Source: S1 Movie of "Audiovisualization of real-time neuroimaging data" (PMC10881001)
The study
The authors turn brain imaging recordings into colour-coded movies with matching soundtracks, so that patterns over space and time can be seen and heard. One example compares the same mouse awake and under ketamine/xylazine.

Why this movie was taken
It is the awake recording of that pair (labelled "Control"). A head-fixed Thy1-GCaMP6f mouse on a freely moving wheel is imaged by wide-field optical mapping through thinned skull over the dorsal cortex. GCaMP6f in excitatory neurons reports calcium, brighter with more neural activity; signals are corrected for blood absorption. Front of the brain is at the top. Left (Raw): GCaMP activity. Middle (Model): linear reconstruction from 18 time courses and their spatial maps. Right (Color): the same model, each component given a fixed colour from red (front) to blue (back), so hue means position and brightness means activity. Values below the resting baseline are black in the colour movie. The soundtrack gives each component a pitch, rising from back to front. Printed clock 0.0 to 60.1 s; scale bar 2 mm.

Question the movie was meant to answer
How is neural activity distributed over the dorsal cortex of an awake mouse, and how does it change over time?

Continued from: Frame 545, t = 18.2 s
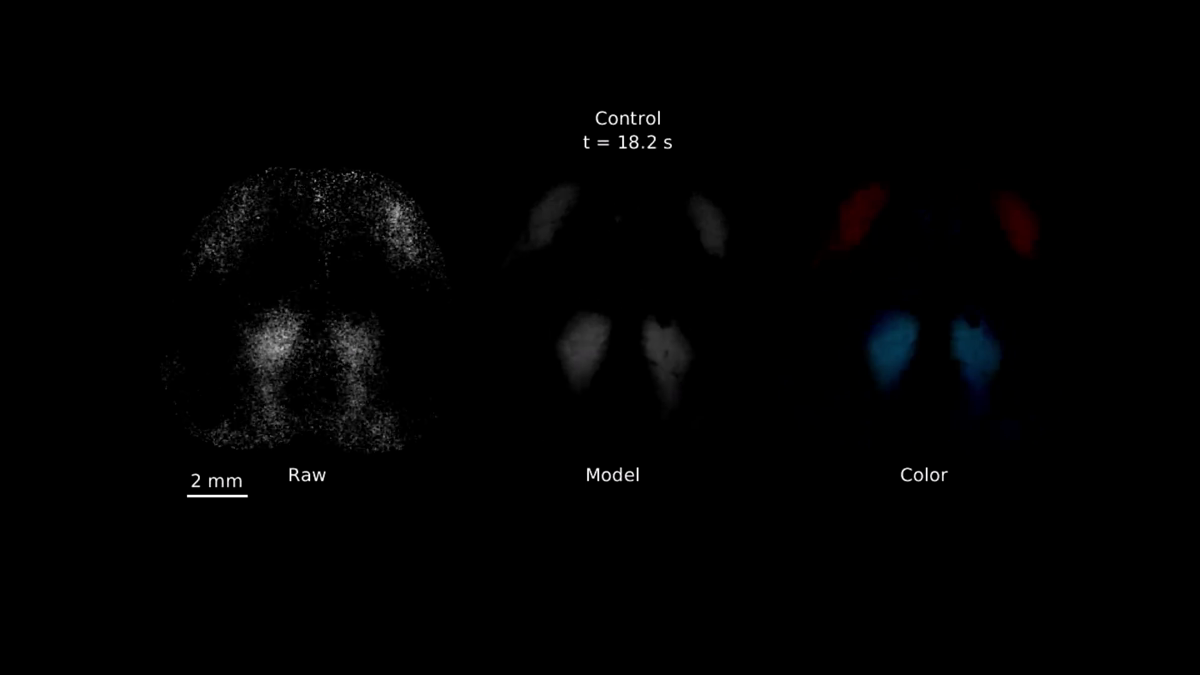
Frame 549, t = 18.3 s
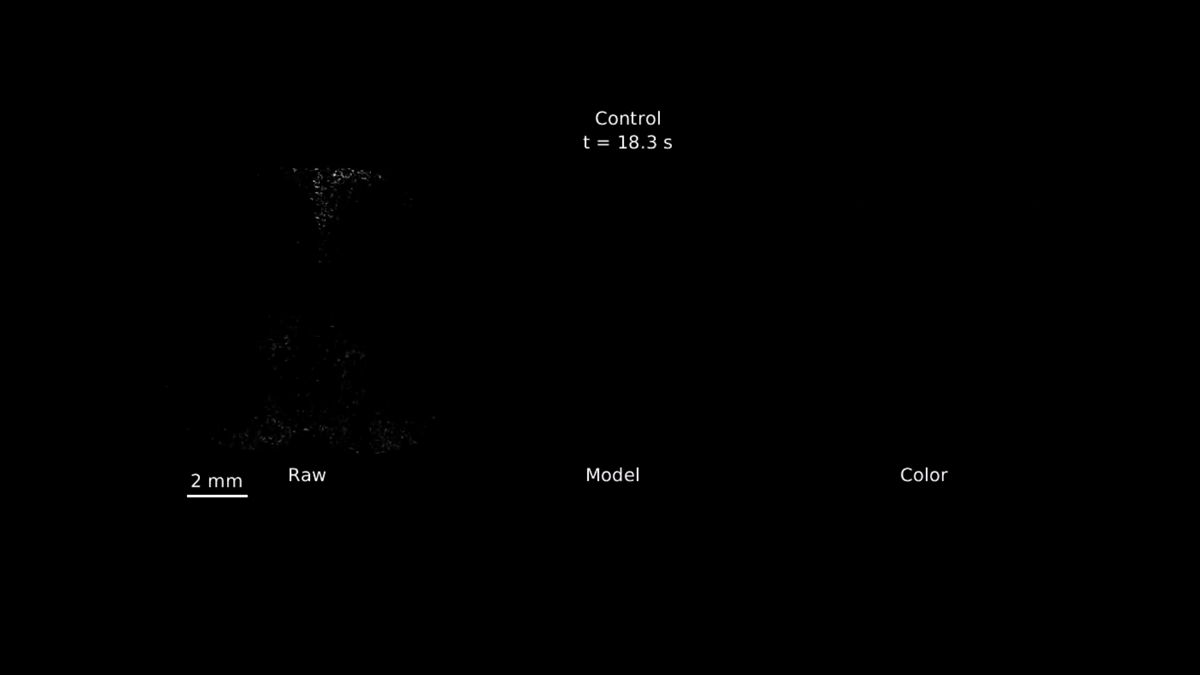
The dorsal cortex drops into its shared low-activity state, as frontal and posterior areas lose excitatory firing together. Within about 0.1 s both anterolateral frontal bands vanish and medial parietal cortex falls to faint speckle on both sides. I proposed partly separate drives for front and back, but this joint shutdown, like that at 15.2 s, suggests a common influence can end both. Falling arousal, the end of a movement or widespread inhibition could do this. Because both were already weak, only a small further fall was needed to reach baseline.

The stronger medial parietal patch loses its lead, and the remaining signal there is no brighter than that along the posterior visual edge. The model is almost black, so these remnants may be calcium still being cleared, or noise.

The frontal midline wedge remains as the bands disappear, again showing its independence. Residual blood signal or motion remains likelier than motor firing, though medial frontal activity is not excluded.

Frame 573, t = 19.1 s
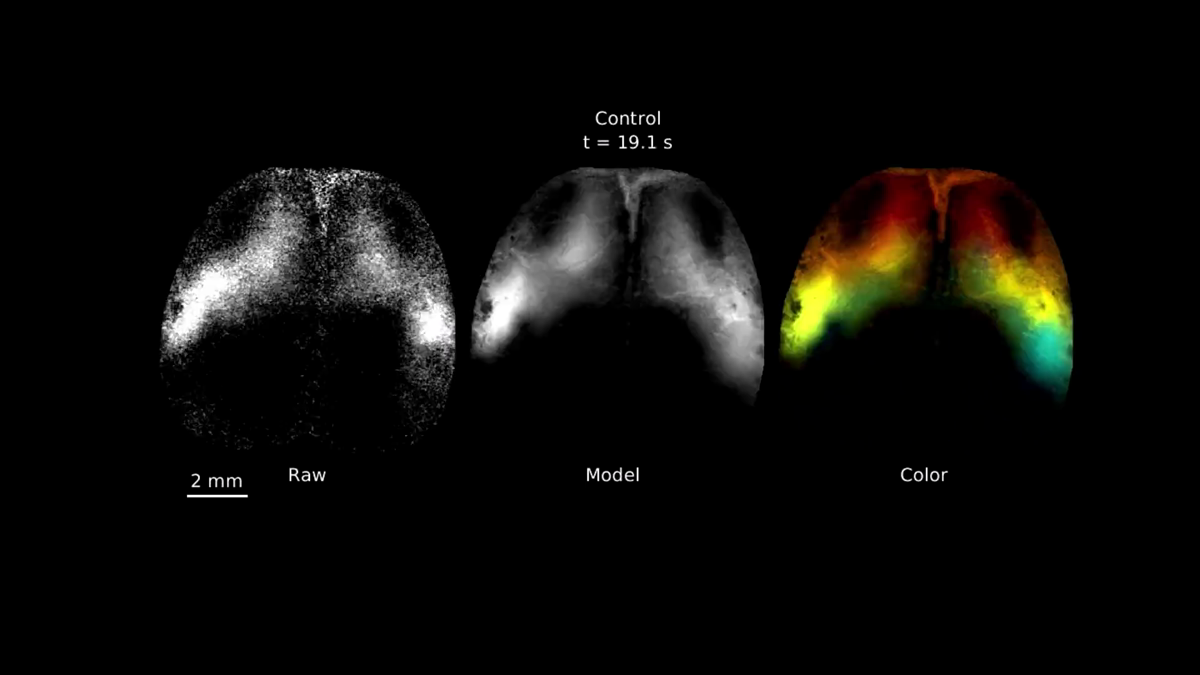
The dorsal cortex stays in its low-activity state for about 0.7 s, then lateral somatosensory and motor cortex fire together in both hemispheres within about 0.1 s. By 19.0 s both lateral margins and a posterolateral focus in one hemisphere are weakly active, so some recruitment precedes the jump. At 19.1 s probable barrel cortex, about 4 mm from the midline, is strongest on both sides, though the opposite burst is more extensive than the one near the earlier focus, which it lies some 1.5 mm in front of.

Motor cortex 1–2 mm from the midline joins in, but anterolateral frontal cores stay dark, so this differs from the earlier frontal pulses. Bilateral whisking or limb movement, with thalamic feedback, fits; so does a spontaneous callosally coupled burst. Medial parietal and visual cortex stay mostly below baseline, arguing against a global arousal surge.

The midline wedge strengthens while the cortex is still quiet, again favouring vascular signal or motion.

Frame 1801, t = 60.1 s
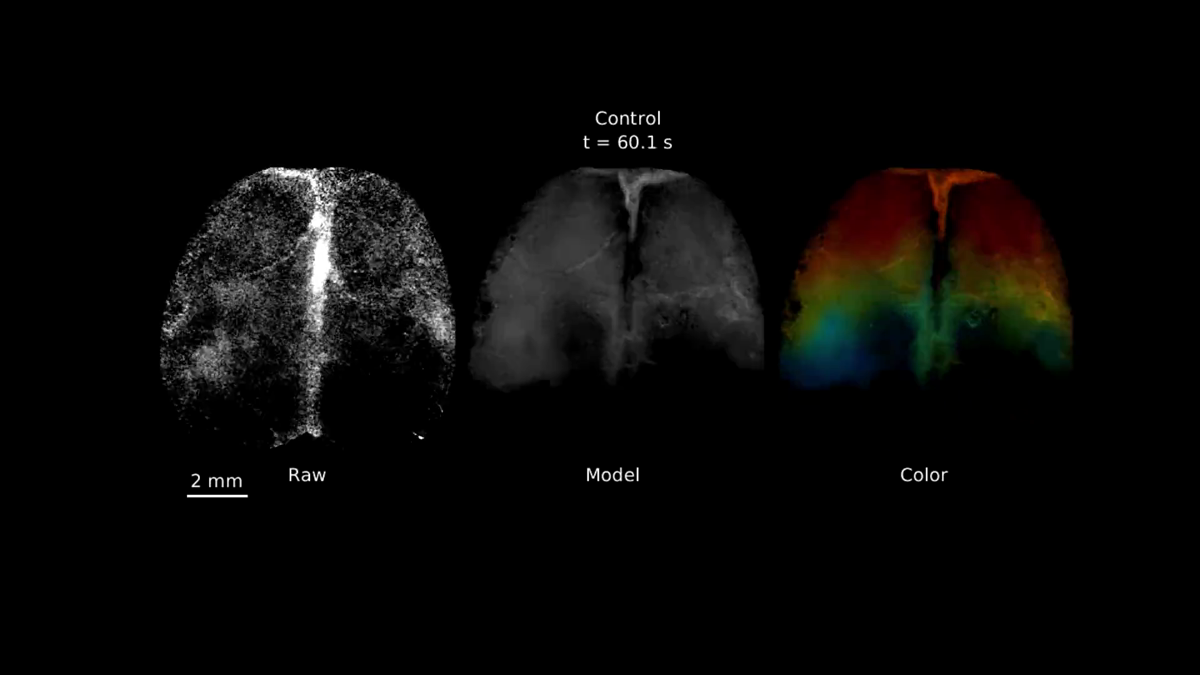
Over the last 41 s the cortex keeps cycling through the same regional patterns, with two much larger posterior activations, and ends only weakly active. The sensorimotor activity of 19.1 s continues, spreads widely at 20.7 s, gives way to frontal cortex by 21.4 s and ends in the longest lull, 22.3–23.1 s. A broad activation at 24.0 s, larger in one hemisphere, breaks it. Barrel, somatosensory and frontal episodes then alternate, with strong bilateral frontal pulses at 35.4–36.5 s.

Medial parietal, retrosplenial and visual cortex ignite on both sides at 39.9 and 56.8 s, each for about a second, the second the strongest event of the recording. Frontal and lateral cortex precede both. Barrel cortex falls to near baseline on both sides as medial parietal activity persists, while one visual focus remains until about 44 s. The match to the locomotion pattern in other mice (PMC10592480) suggests running or a large body movement, though behaviour is not shown. A quiet spell follows at 58.4–58.9 s, then a brief bilateral frontal and lateral pulse at 59.8 s. At 60.1 s activity is weak and diffuse.

Signal over the midline vein climbs through the minute, mostly after about 24 and 40 s, and changes over seconds rather than the tenths of a second seen in cortex. This fits residual blood signal rather than medial firing, and it partly contaminates the final image.

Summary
Excitatory neurons of the dorsal cortex, linked by thalamic, callosal and long-range connections, fire in regional groups, which GCaMP6f reports as calcium. Activity moved among a few recurring patterns within tenths of a second, throughout the minute. Lateral somatosensory cortex led at 0.0 s. Widespread lulls (7.0, 10.8, 15.5, 18.3–19.0, 22.3–23.1 s) alternated with whisker-cortex bursts, often one-sided or unequal (7.1, 9.0–9.2, 15.8, 17.0–17.1 s), some with activity in probable whisker motor cortex on the same side. Anterolateral frontal cortex fired on both sides, pulsing repeatedly from 11.4 to 15.1 s and strongly at 35.4–36.5 s. Medial parietal, retrosplenial and visual cortex activated broadly at 10.0, 17.5, 39.9 and 56.8 s, the last two strongest. Lateral sensorimotor cortex fired on both sides at 19.1 s. At 60.1 s cortical activity was weak and diffuse. A midline signal that grew slowly over the minute is probably residual blood or motion signal. Running or body movement is the likeliest drive of the posterior events, by comparison with other mice, while frontal pulses fit resting fluctuation as well as face movement; behaviour was not shown, so neither is established.

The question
The movie largely answers where and when, not why. Activity is patchy and regional. Left and right anterolateral frontal cortex rise and fall almost as one (correlation about 0.95), as do the medial parietal areas (0.96), but the two barrel cortices much less (about 0.57), so bilateral symmetry depends on the area. Frontal and medial parietal activity are almost uncorrelated, which argues against one global drive. Patterns replace one another within 0.1–0.3 s, separated by lulls. These values come from a display that clips high and low signals, so they are approximate. The 18-component model misses some local foci and adds faint spots where GCaMP is at baseline (7.1, 15.8 s). Midline contamination grows with time. One animal and one recording cannot show how general this is.

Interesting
1. Barrel and probable whisker motor cortex on the same side vary together (correlation about 0.5, against 0.3–0.4 across the midline). In one-sided barrel bursts the same-side motor area was usually the more active, yet some bursts (7.1, 15.8 s) recruited none. This fits the known barrel-to-motor projection (PMC5938399), gated by state or burst size. Confidence is moderate, since areas are inferred from position. Test with whisker video and silencing of either area.

2. Barrel cortex falls to near baseline during all four large posterior activations. It is surprising, because barrel neurons in other mice fire more during running (PMC6565743). Selective inhibition, lost whisker drive or overcorrection for blood could explain it. Confidence is moderate that it recurs, low for the cause. Test with electrical recording, whisker video and interneuron imaging at running onset.

3. Frontal cortex pulses with and without posterior activity (13.1–15.1 s), yet both can shut down together (15.2, 18.3 s). In other awake mice, frontal fluctuations are largest at rest and shrink before running (PMC10592480), so frontal pulses and posterior bouts may mark different states, with a shared off-switch. Confidence is low, because weak signals easily reach the threshold together. Test by measuring firing, pupil, face movement and running, then suppressing noradrenergic or cholinergic input.

